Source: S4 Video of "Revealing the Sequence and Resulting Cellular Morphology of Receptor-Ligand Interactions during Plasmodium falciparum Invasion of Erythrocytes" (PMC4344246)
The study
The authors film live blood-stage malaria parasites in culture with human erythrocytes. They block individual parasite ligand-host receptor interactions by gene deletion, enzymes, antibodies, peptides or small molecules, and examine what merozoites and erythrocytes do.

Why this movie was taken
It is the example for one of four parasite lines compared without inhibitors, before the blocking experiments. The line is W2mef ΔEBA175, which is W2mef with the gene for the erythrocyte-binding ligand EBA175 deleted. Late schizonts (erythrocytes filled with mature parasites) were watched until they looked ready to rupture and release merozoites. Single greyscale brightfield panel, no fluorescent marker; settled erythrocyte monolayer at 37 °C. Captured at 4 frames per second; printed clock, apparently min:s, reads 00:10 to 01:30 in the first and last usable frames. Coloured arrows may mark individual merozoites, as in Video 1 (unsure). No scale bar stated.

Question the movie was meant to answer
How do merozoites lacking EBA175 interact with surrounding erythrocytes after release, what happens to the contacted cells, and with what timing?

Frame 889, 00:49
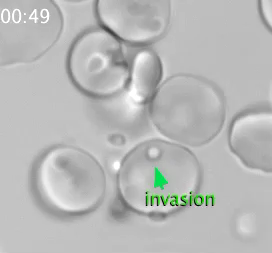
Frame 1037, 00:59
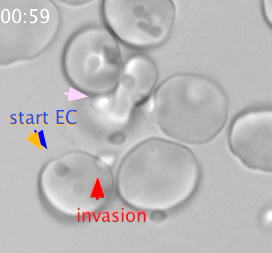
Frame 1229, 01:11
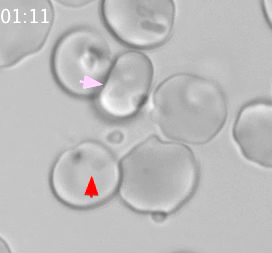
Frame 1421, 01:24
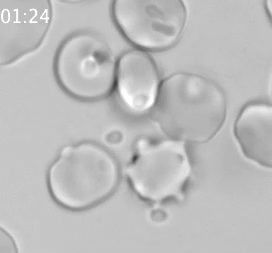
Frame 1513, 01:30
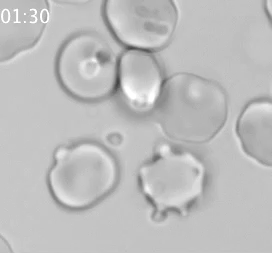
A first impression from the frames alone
A persistent dark spot drifts to the rim, and a parasite-sized knob then swells out at that spot. Seen: after the second annotated entry, a compact dark spot persists in this host from about 00:44. It lies closer to the rim by 01:13, reaches it around 01:16-01:19, and a smooth bright knob with a narrow base grows there until 01:30 while the rest of the rim stays smooth. The notes describe the knob but do not trace it back some 30 seconds to this spot. Inference: (a) a recently entered parasite or its vacuole is being pushed back out; (b) an incompletely sealed entry site everts as the host contracts; (c) a single spicule was first seen face-on and then turned into profile; (d) a merozoite was always outside and rolled into view. A bulge at a retained parasite would matter because an ended 'invasion' label would not then guarantee stable entry. Cell rotation is the main alternative.

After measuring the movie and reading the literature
Infected red cell bulges beside its dark spot
In one red cell entered by malaria parasites, a small bulge grew from the cell edge right beside a long-lasting dark spot; it is most likely an ordinary early spike of the cell's known reaction to invasion, although a parasite moving back out cannot be excluded.

Two limits come first. This is one cell, and brightfield cannot show whether the knob contains a parasite; the deciding test, a labelled merozoite and host membrane in 3D, cannot be run here.

After two parasites are labelled as having entered the left-hand red cell, a compact dark spot is present near its upper margin from about frame 790. It is real: through frame 1345 it is 24-38 grey levels darker than its surroundings, against 2-4 at random places in the same cell, and it beats all controls in 176 of 176 sampled, non-independent frames. The rim above it flattens around frame 1009, carries a low bump by 1255-1300, and grows a bright, narrow-based knob from about 1366 to the end. The knob reaches about 8 px, near the 7-9.5 px of free merozoites.

The first reader's link in place and time holds, but the spot was not seen to become the knob. For about 6 s both are visible, knob outside and spot at its base, while the spot fades. A steady outward drift could not be measured.

The simplest account is the start of echinocytosis, the spiky reaction that usually follows invasion. The authors mark its start on this cell at frames 1027-1045. That is about 34 s after the first parasite's invasion label was last seen, and the paper's mean delay for this line is 35.1 s. The neighbouring invaded cell grows a matching knob that becomes one of many spikes.

I then asked whether first projections generally form beside the parasite. They do not: 3 of 9 scorable hosts across four movies fit, 5 do not, and 1 is a tie. A projection can stand beside a retained parasite or spot at some time, as in 4 of 7 hosts in the other movies, but spikes also arise elsewhere and often first. The closeness of knob and spot may therefore be chance.

Several facts go against my reading: the host has one knob only when the movie ends, the spot fades as the knob swells, the knob is merozoite-sized, and not all three labelled parasites can be found inside. An entered parasite moving back out stays possible at about 12%. Published ejections came later, after complete echinocytosis or minutes after entry, and nothing detaches here.

The paper times echinocytosis but does not map its first site. What remains is one extra example of a known reaction. The challenge to the 'invasion' label is not supported, and not excluded.

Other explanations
1. A parasite or its vacuole being pushed out there, about 12%. For: spot fades as a merozoite-sized knob appears; two of three labelled parasites are not clearly traceable at the end; ejection after entry is published. Against: knob and spot are separately visible for about 6 s; nothing detaches; published ejections came after echinocytosis was complete or several minutes after entry.
2. Eversion of an incompletely sealed entry site without a parasite, about 6%. For: place. Against: nothing specific; no membrane or sealing marker, so untestable here.
3. A spicule already present, first seen face-on as the spot and then rolled into profile, about 9%. For: spot fades as knob brightens; the knob moves round the rim late on. Against: the two coexist; the red-labelled internal disc does not move round with the knob by hand measurement, though an internal object need not follow the membrane.
4. A merozoite always outside that rolled into view, about 3%. For: size. Against: gradual growth from a low bump continuous with the rim.
Other or unresolved: about 2%.

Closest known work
Nearest: PMC4344246 (source, opened): same cells; echinocytosis named, timed and labelled on this host. What is left as new: one example of a projection directly beside a dark spot.
PMC8206130 (opened passages): lattice light-sheet; with R1 peptide, external tethers arise beside the attachment site and coincide with echinocytosis; ejection minutes after full entry in cholesterol-depleted cells. Same: projection at the parasite's site. Differs: inhibitor or treated cells, labelled, 3D.
PMC7644091 (opened passages): ejection in 13/333 events of control-treated parasites, after echinocytosis is complete, through the same pore. Differs: actual exit seen; none here.
PMC7723409 (opened passages): delta-SUB2 merozoites, host lysis sometimes with ejection. Differs: mutant, lysis.
PMC3515438 (opened passages): timing of spikes and rotation of the parasite inside; no site given there.
PMC10393984 (opened passages): general sequence only.

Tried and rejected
Rejected: 'the first projection arises beside the parasite'. Scored by eye in 9 hosts. Yes 3: left and right hosts here, S1 yellow. Tie 1: S3 upper host, corners beside the parasite and at the far end at about the same time. No 5: S1 small upper host (first spikes at top, parasites left and lower left), S1 upper-right host (whole rim at once), S1 red host (lower rim angular by 2921, spicule beside parasite later), S2 blue host (first bright projection at top by 1971, the one beside the spot by about 2681-2741), S2 black host (crenated all round, parasite had entered upper left). Unscorable: S2 green host, S3 host already crenated; the crowded upper hosts of this movie were not scored.
Automatic knob tracking before frame 1360 locked onto the bright rim at its search limit; not used. Circle fits were often off, so no rim-distance curve is claimed. Counting three parasites inside beside the knob failed: the middle patch is too faint. One merozoite size reading hit background and was dropped. S3 is not the same clip as S4 despite equal size and length.

